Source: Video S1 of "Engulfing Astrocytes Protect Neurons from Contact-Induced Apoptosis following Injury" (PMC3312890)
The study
The authors grow neural stem cells from the cortex of E14 C57/BL6 mouse embryos, differentiate them for 8–10 days into a mixed culture of neurons, astrocytes and oligodendrocytes on coated glass, cut the culture with a scalpel as an in vitro model of brain injury, and study how the different cells respond to the injury and to the dead cells it leaves.

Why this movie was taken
It is a close-up time-lapse of an injured culture, started soon after the cut. It is a single greyscale transmitted-light panel (apparently phase contrast) with no fluorescent marker, so cell types are judged by shape and behaviour. The yellow A marks an astrocyte and the red stars mark cell corpses; other cells are unlabelled. The white dashed lines represent the scratch. Scale bar 20 µm. The paper gives 5 min between images for the time-lapse films it analysed; whether this holds for this file is not stated, and no clock is printed.

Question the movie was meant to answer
What happens to the marked astrocyte and the marked cell corpses beside a fresh cut over time?

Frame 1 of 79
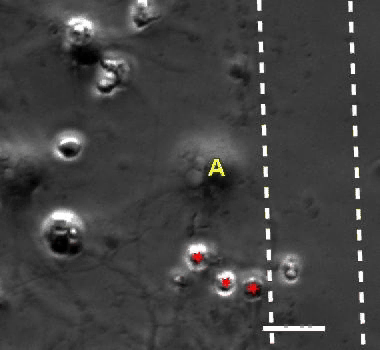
This is a flat neural culture grown from embryonic cortical stem cells, in which astrocytes spread thinly over the glass and support neurons and oligodendrocytes. Microglia, the brain's main phagocytes, come from the yolk sac rather than from neural stem cells, and cultures made this way contain none (PMC4865996), so any clearing of dead cells should fall to the neural cells themselves. In other work, astrocytes recognise phosphatidylserine on dying cells through receptors such as MERTK and MEGF10, and extend actin-driven processes towards wounds. The cut creates both stimuli at once: a free edge and nearby corpses.

At this moment the marked astrocyte lies about 15 µm from the edge of the cut. Its centre is thick enough to look dark under a bright glow, with smooth round vesicles up to about 6 µm wide beside it, probably vacuoles; outward it thins into a sheet whose true margin cannot be traced. The three marked corpses lie roughly 30–40 µm from its centre, each rounded to about 8 µm and mostly ringed by a bright halo, as expected of compact bodies that have lost their spread attachment. Fine processes, probably neurites, still cross the uncut side, while the roughly 30 µm scratch is nearly bare apart from one small rounded body. No engulfment is evident yet, although a thin lamella already touching the corpses could escape detection.

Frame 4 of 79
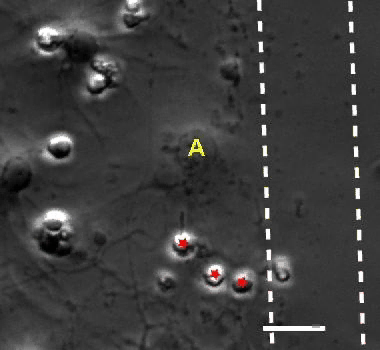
The astrocyte has probably already attached to the nearest corpse and begun pulling on it. The whole culture drifts during this interval, but measured against stationary cells and wound-edge debris, that corpse moves steadily about 4–5 µm toward the astrocyte's side. The second corpse moves about 3 µm the same way and the third only about 2 µm, a falloff that argues against simple drift. A fine process between astrocyte and corpse goes from broken and bent to a short, straight line meeting the corpse, as a fibre would under tension.

The astrocyte's nuclear region shifts the same way, by roughly 4–7 µm, so the gap to the nearest corpse does not shorten; the corpse seems to trail behind a cell that is itself moving. Actomyosin contraction in a thin astrocyte process could provide the force; an old neurite recoiling after the cut could do the same. The corpses stay round and haloed, so they still appear to be outside the cell. The astrocyte's thick centre and vacuoles fade to a faint oval with scattered granules, but a focus change alters other cells too, so spreading cannot be inferred.

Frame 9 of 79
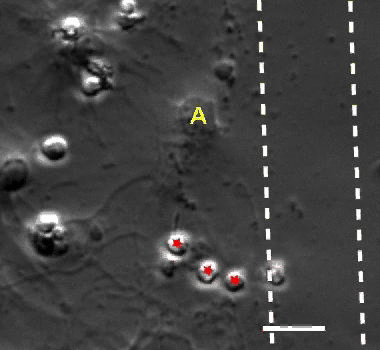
The astrocyte is reorganising lengthwise. Its rounded central region, probably the nucleus with the cytoplasm around it, has shifted about 10 µm parallel to the cut, away from the corpses, mostly midway through the interval. That region now has a brighter, better-defined border, as if thicker. Dark granules trail behind it toward the nearest corpse, so the cell is probably elongating, with its nucleus moving forward inside a thin cytoplasm still spread over the glass, rather than simply leaving.

The marked corpses mostly follow the field's drift, and the distance from the astrocyte's centre to the nearest one grows from about 31 to 41 µm. The earlier suggestion of astrocyte traction is therefore weakened: any pull has not been sustained. Contact remains possible, because the short process still meets that corpse and a dark fragment beside it shifts toward the astrocyte, perhaps debris carried on its surface. A small unmarked body also closes about 5 µm onto the nearest corpse, pointing to local forces from an unseen process or lamella. All three marked corpses remain round and haloed, so engulfment is not evident.

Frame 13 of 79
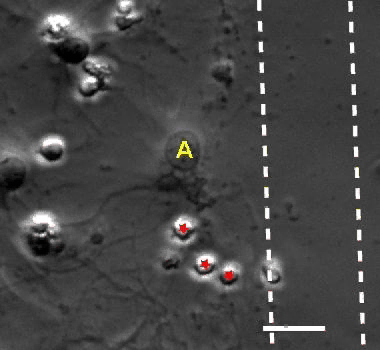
The astrocyte now appears to be pulling the nearest corpse in while its own nucleus moves to meet it. Its rounded nuclear region, now a clear disc about 11 µm across, reverses direction and travels roughly 11 µm toward the corpse, while that corpse moves about 5 µm toward it, shrinking the gap from about 41 to 25 µm. The other two corpses shift about 2 µm at most, and the nearest one separates from its small unmarked neighbour, so drift cannot explain this.

Between them, the scattered granules gather into a compact cluster and the short process shortens until it is no longer distinct. Actomyosin contraction and retrograde actin flow probably draw this cargo toward the cell centre. This revives the traction idea and shows that the earlier departure was temporary. A neurite-like fibre now ends in a dark swelling at the cluster, perhaps a neuronal process caught in the same pull. The corpses remain round and haloed, so engulfment is still not evident.

Further from the cut, a smooth dark body about 9–10 µm across rounds into view between a cell clump and a bright body. Its size and the small dark spots inside it, like nucleoli, suggest the nuclear region of a second spread cell, comparable to the marked astrocyte's disc.

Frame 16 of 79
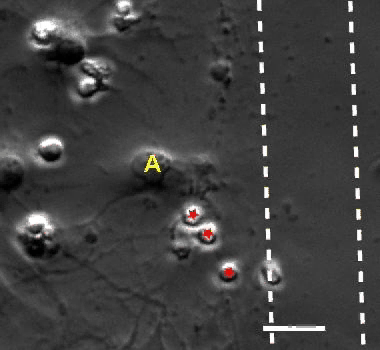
The astrocyte has extended its grip to a second corpse. The second corpse travels about 10 µm, mostly in the latter part of the interval, and comes into contact with the nearest one, which moves about 5 µm. The small unmarked body follows by a similar distance. The third corpse barely moves, so attachment is selective and drift is excluded.

This cargo converges on the granule cluster, not on the nucleus. The nuclear region first edges toward the cut, then swings back, ending about 11 µm away on the side farther from the cut. The pull therefore probably comes from actin flow or contraction in a thin lamella carrying the granules. A bright ridge now joins the nuclear region to the cluster, perhaps a thickened, contracting cell margin. The dark swelling I suggested was neuronal now merges with the nuclear region's underside, so that fibre may instead be the astrocyte's own process. Both pulled corpses stay round and haloed: they are being gathered, with no visible engulfment yet.

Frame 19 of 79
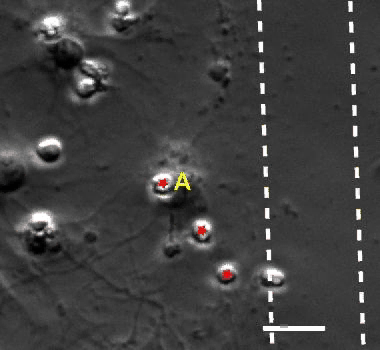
The astrocyte has drawn the first corpse onto its cell body, the strongest sign yet of active capture. The corpse travels about 14 µm, most of it in a late jump of roughly 9 µm, and ends overlapping the nuclear region, about 6 µm from its centre. Meanwhile the nucleus swings toward the cut, so the two slide past each other and the corpse reaches the side it had faced away from. Rearward actin flow over the cell surface, with myosin contraction, could carry an attached particle this way.

The fibre I was unsure about widens smoothly into the cell body before its thick base withdraws, supporting it as the astrocyte's own process; its release may let the nucleus spring back. A straight strand still links the body to the small unmarked particle. The second corpse moves only about 2 µm and loses contact with the first, so the earlier shared pull has broken. The captured corpse stays round and haloed, so it could be on the surface, in a phagocytic cup, or newly enclosed.

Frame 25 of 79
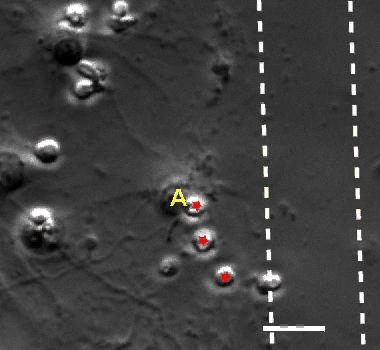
The astrocyte keeps hold of the captured corpse but carries it around its nuclear region rather than holding it in one place. After a brief pause, the corpse sweeps in an arc past the nucleus, ending about 13 µm from its start on the side facing the cut, while the nuclear region shifts back the other way. The granules also move toward the cut, so corpse and cytoplasm probably share one flow, driven by actomyosin or by the cell turning. The corpse could be riding on the surface or inside a vacuole; its persistent roundness and halo cannot decide between them.

Grip elsewhere loosens. The small unmarked body retreats about 5 µm and comes off its strand. The strand remains as a short curved stub whose tip stays almost where it was, rather than recoiling into the cell, so it is probably a process anchored to the glass. The second corpse also slips about 3 µm away from its earlier course, and the third barely moves. Fine straight fibres now radiate from the body, probably anchored processes under tension. Digestion is not evident.

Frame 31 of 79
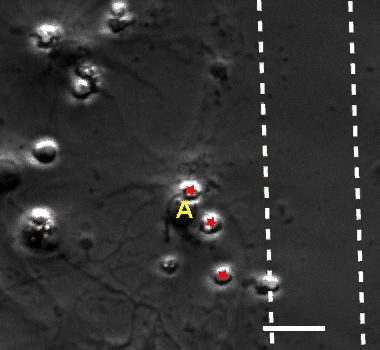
The astrocyte now gathers a second corpse against its cell body while keeping the first, so the slackening I described earlier was only temporary. A dark band, probably thick cytoplasm or a process, first appears between the nuclear region and the second corpse. That corpse then travels about 9 µm inward before slipping back about 2 µm, leaving it beside the cell body, roughly 9 µm from the nucleus compared with 16 µm before. The third corpse moves only about 1 µm, so local actomyosin traction is a better explanation than drift.

The first corpse jumps about 6 µm past the nucleus, swings away from the cut, then returns, ending about as close to the nucleus as it began. Such circling suggests cargo firmly held by a churning or turning cell. Both corpses remain round and haloed, so capture is clear but enclosure is not.

Further from the cut, the bright body is moved about 11 µm past the second cell's smooth dark body, mostly in one step, and the dark body then flattens and loses its outline. That cell, probably also an astrocyte, therefore seems to swing cargo past its nucleus as the marked one does.

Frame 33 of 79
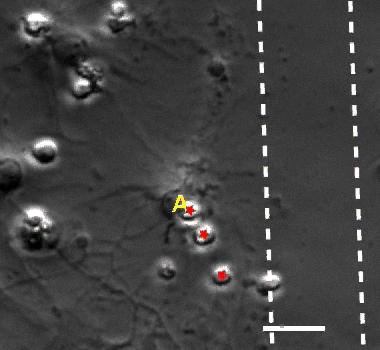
The astrocyte is rearranging its captured cargo rather than finishing engulfment. The first corpse slides about 6 µm past the nuclear region, faster in the second half of the interval, while that region shifts about 4 µm away from the cut. The corpse ends overlapping the cell body on the side facing the second corpse, and the two corpses now nearly touch. The second corpse meanwhile slips about 4–5 µm back outward, from about 9 to 14 µm from the nucleus, so its hold looks looser than I suggested. The third corpse stays still, which rules out drift.

The dark band reaching the second corpse shrinks to fragments as it slips, and the nearby short dark process bends. Both fit a cell margin retracting or relaxing. A brighter patch with radiating fibres forms on the granule side, probably cytoplasm thickening as actomyosin tension shifts there. The first corpse is again the more firmly held, but both remain round and haloed, with no sign of enclosure or digestion.

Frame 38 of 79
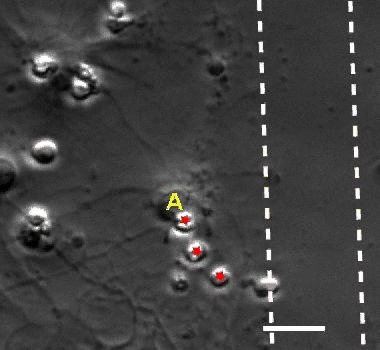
The astrocyte keeps the first corpse but loses much of its hold on the second. The first corpse rocks beside the nuclear region and shifts only about 4 µm overall. The second is briefly pulled back against it, then jumps about 4 µm outward in one step and drifts further, ending about 17 µm from the nucleus compared with 14 µm before. The small unmarked body meanwhile swings about 6 µm toward the second corpse's side, as the third stays nearly still. Their convergence suggests a shared lamella or another cell pulling there, not simple release. The corpses remain round and haloed, with no visible enclosure.

Further from the cut, the second spread cell goes on moving its cargo. The bright body travels about 13 µm toward the neighbouring clump, then slows, while fine fibres fan out behind it, resembling those around the marked astrocyte. This strengthens the reading of a spread, contracting cell, probably another astrocyte.

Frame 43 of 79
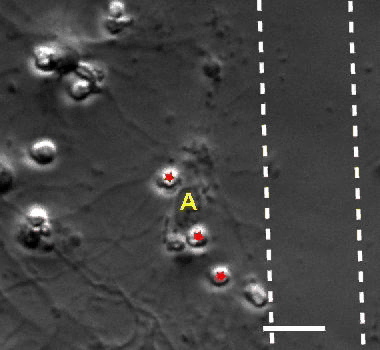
The astrocyte switches from slack to a strong inward pull on several pieces of cargo at once. At first the second corpse slips about 5 µm outward until it touches the third, while the first edges away from the nuclear region. In the last two steps the first corpse sweeps about 17 µm past the nucleus to its far side, which shifts toward the cut. Together, the second corpse returns about 8–9 µm and the small unmarked body follows, ending beside it next to the cell. The third corpse ends almost where it began, so drift is excluded.

This synchrony suggests one contractile sheet carrying all three, and corrects my view that the second was being lost. The bright, fibre-fringed patch fades as the sweep begins, perhaps because stored tension is released there. The small body comes to rest at the tip of the short anchored process it left earlier. That process now looks beaded but has not moved, so the body has been carried to it rather than reeled in by it. A dark patch follows the cargo inward with fine fibres fanning out behind, probably the thickened, retracting margin of the sheet, although another cell pushing is possible. The corpses remain round and haloed, with no evident enclosure.

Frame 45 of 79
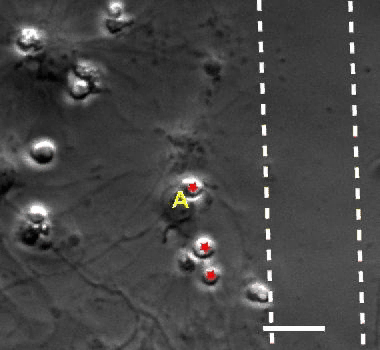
The astrocyte is now losing its grip on the outer cargo while drawing the first corpse further onto its cell body. In the first half of the interval the pull continues, bringing the second corpse about 4 µm inward, to roughly 8 µm from the nucleus. It then jumps about 8 µm back out alongside the small unmarked body, ending about 17 µm away. The short anchored process stays in place at the cell's edge, hooked at its base, so it neither followed the cargo nor recoiled. The dark patch behind the cargo and the fibres fanning from it fade, consistent with cytoplasm that was under tension.

The first corpse moves steadily about 8 µm toward the cut and now overlaps the nuclear region. These opposite movements weaken my single-sheet idea; separate attachments fit better. The third corpse finally shifts, about 3 µm toward the second, perhaps through a shared strand. Halos persist, so enclosure remains unproven.

Further from the cut, the bright body springs about 8 µm off its clump as the dark body between them breaks up, probably another failed hold.

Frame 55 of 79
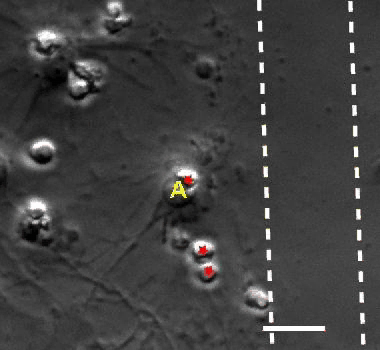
The astrocyte keeps the first corpse firmly but gains little on the others. That corpse sweeps about 7 µm across the nuclear region away from the cut, circles back to the cut side, then slides over the cell body again, ending only about 2–3 µm from where it began. This is repeated handling rather than steady uptake, probably driven by shifting actomyosin flow.

The third corpse has now joined the cargo. It moves about 5 µm inward until it abuts the second, as the second makes a briefer inward excursion, and both then slip back together, still touching. Adhesion between them or a shared process would explain this coupling. The small unmarked body instead travels about 7 µm inward, continuing as the corpses retreat, which supports separate attachments. Dark cytoplasm thickens between the cell body and this cargo, and a long process away from the cut becomes straighter and stouter, perhaps as an anchor. Halos persist, so enclosure remains unproven.

Further from the cut, the sprung body returns about 5 µm toward its clump as the dark body and radiating fibres re-form, so that hold was not lost.

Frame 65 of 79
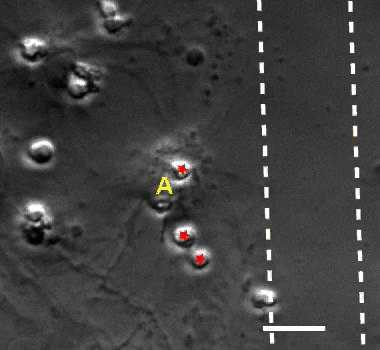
The astrocyte hauls in its outer cargo again, and the small unmarked body has probably reached the cell. That body travels about 12 µm inward, mostly in the last step, and the best match for it is now a faint, small ring at the margin of the cell body. Having lost its former outline, it is the best candidate yet for uptake, although it could lie on the surface or be masked by thick cytoplasm.

The second corpse follows about 8 µm and the third about 5 µm, touching until the end, when a gap opens between them; their coupling was therefore breakable. The first corpse crosses the nuclear region away from the cut, then moves about 8 µm toward the granules. The long process thins as this sweep begins, so it was no lasting anchor. All three marked corpses keep their halos, so enclosure remains unproven.

Further from the cut, the other gathered body lurches about 10 µm toward its clump, then recoils as the dark body fades, repeating that cell's pull-and-release.

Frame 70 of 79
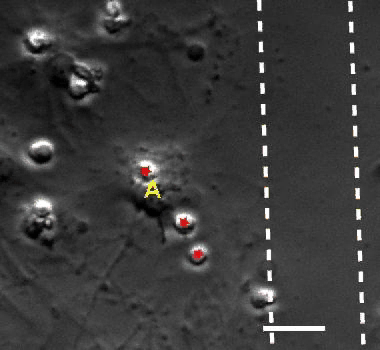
The astrocyte draws the small unmarked body under or into its thick margin, where it can no longer be followed. The faint ring breaks up early, but a short bright arc persists inside the dark margin through most of the interval and is lost only in the last step, as that margin thickens and curves like a cup. This fits uptake, although a particle lying under or on that edge would be masked in the same way.

The first corpse sweeps about 12 µm away from the cut, with almost no movement at first and then large steps, while the nuclear region shifts only a few micrometres the same way. The corpse's halo is now less even on the side facing the nucleus, so it may be settling into the cell, but it remains compact.

The second corpse is drawn about 6 µm inward, then slips back about 2 µm; the third follows only about 2 µm. The dark spike beside the second corpse is the same short anchored process as before, still in place while the corpse passes it, so it is not handling the corpse. The long process loses its visible link to the cell body, consistent with a released attachment as the margin contracts.

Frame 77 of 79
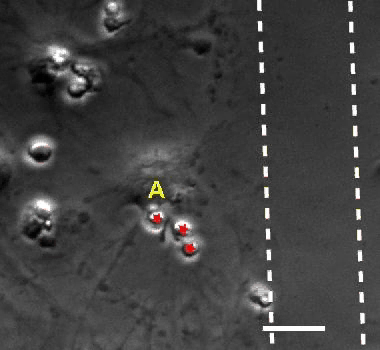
The astrocyte swings its main cargo across the cell again and now holds all three marked corpses in one cluster. The first corpse travels about 16 µm back toward the other two, with its largest moves near the middle and in the last step. The second and third are first drawn about 4–6 µm inward and close up until they touch, then slip back, the second ending about 2 µm outside its starting point. Debris at the wound edge barely moves, so actomyosin-driven transport explains this better than drift.

The first corpse ends beyond the dark cup-like margin, which thins abruptly in the last step, as if contracted cytoplasm had relaxed. Its halo is complete again, so my suggestion that it was settling into the cell now looks wrong. A dark granule about 3 µm wide follows the corpse along its cut-facing side, then stays with the cell when the corpse leaves; a tiny bright body appears beside the corpse itself. Both are smaller than the roughly 5 µm unmarked particle, so either could be a remnant of it, or an ordinary vesicle or scrap. Its uptake and the engulfment of the corpses remain unproven.

Further from the cut, the bright body moves about 8 µm and meets its clump, so that cell's repeated pulling has succeeded for now.

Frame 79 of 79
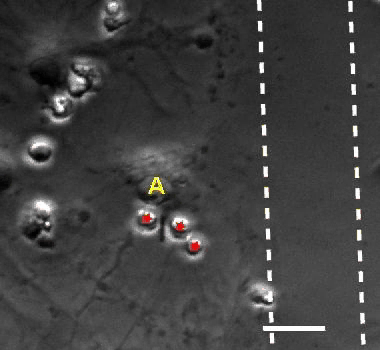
The astrocyte ends the movie still holding and handling its corpses, without visibly finishing engulfment. A brief inward pull brings the first corpse to about 8 µm from the centre of the nuclear region and the third about 2–3 µm inward; both then slip back out. The first finishes about 3 µm farther from the cut, while the second shifts only about 1 µm. As the pull eases, the nuclear region reappears as a smooth disc, probably because contracted cytoplasm has spread again. The short anchored process now stands straight between the first two corpses. It has kept its place while they moved around it, so it marks a fixed attachment to the glass rather than a process pushing them apart.

A tiny bright body stays close to the first corpse, so it may be stuck to it. All three corpses remain compact and haloed: capture is well supported, while enclosure and digestion are not.

Further from the cut, the bright body sweeps about 17 µm past its clump to the other side, still touching, as the dark body becomes smooth again. What I called successful pulling was therefore another round of cargo movement, probably by a second astrocyte.

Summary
A thin, adherent astrocyte beside the cut captures nearby corpses and moves them repeatedly, probably through actomyosin contraction and actin flow in fine processes or lamellae. If images are 5 min apart, which is not stated for this file, the movie lasts about 6.5 h.

The nuclear region first shifts away from the corpses (frames 1–9, about 40 min), then returns as the nearest corpse is pulled in (frame 13, about 1 h). The astrocyte draws in the second corpse by frame 16 (about 75 min) and brings the first onto its cell body by frame 19 (about 90 min). It then carries the first corpse back and forth past the nuclear region, while the second is alternately hauled in and released (frames 31–45, about 2.5–3.7 h). The third joins by frame 55 (about 4.5 h). At the end the corpses lie about 11, 15 and 23 µm from the nucleus, compared with 30–40 µm at the start, still compact and haloed.

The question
The astrocyte stays beside the cut and gathers all three marked corpses, which are dragged toward it, moved around its nuclear region and clustered against it. The movie answers the question partly. Collection is clear: frames 1, 16, 33, 55 and 79 show the corpses converging, and the differing movements of neighbouring bodies exclude simple drift.

Engulfment is not shown. The first corpse overlaps the cell body in frames 19, 33 and 55, but could lie above it, in a cup or inside a vacuole. The small unmarked particle is lost in the cell's thick margin by frame 70, and its fate is unresolved. No corpse visibly shrinks or breaks down, so digestion is not shown either. The astrocyte's identity and the deaths of the marked cells come from the annotation.

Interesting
1. The astrocyte pulls and releases in bouts, sometimes moving several corpses together (frames 43–45, 65–79), while one short process stays fixed in place from about frame 21 to the end. Cargo therefore moves past an anchored cell, which could reflect cycles of contraction or repeated loss of attachment. The movement is well supported; its cause is a guess. Imaging actin and myosin while inhibiting myosin II with blebbistatin would test it.

2. The corpses remain compact for hours after capture. The astrocyte may hold corpses outside, or enclose them and degrade them slowly; in related cultures, astrocytes take almost two weeks to degrade ingested dead cells, partly because actin rings around the phagosomes delay fusion with lysosomes (PMC4865996). Persistence over a few hours therefore does not argue against uptake. I am confident of their persistence, but not of their location. A membrane label with confocal z-stacks would locate them, and a pH-sensitive corpse dye with LAMP1 would report acidification; longer filming would show their fate.

3. Another spread cell, about 60 µm from the cut, also swings a bright rounded body back and forth past a nucleus-like disc, clearly from about frame 16 to the end, so the behaviour may not need direct contact with the wound edge. I am confident of the movement, less sure that this cell is an astrocyte. GFAP staining after filming, and corpses added to uncut cultures, would separate the corpse stimulus from the injury.

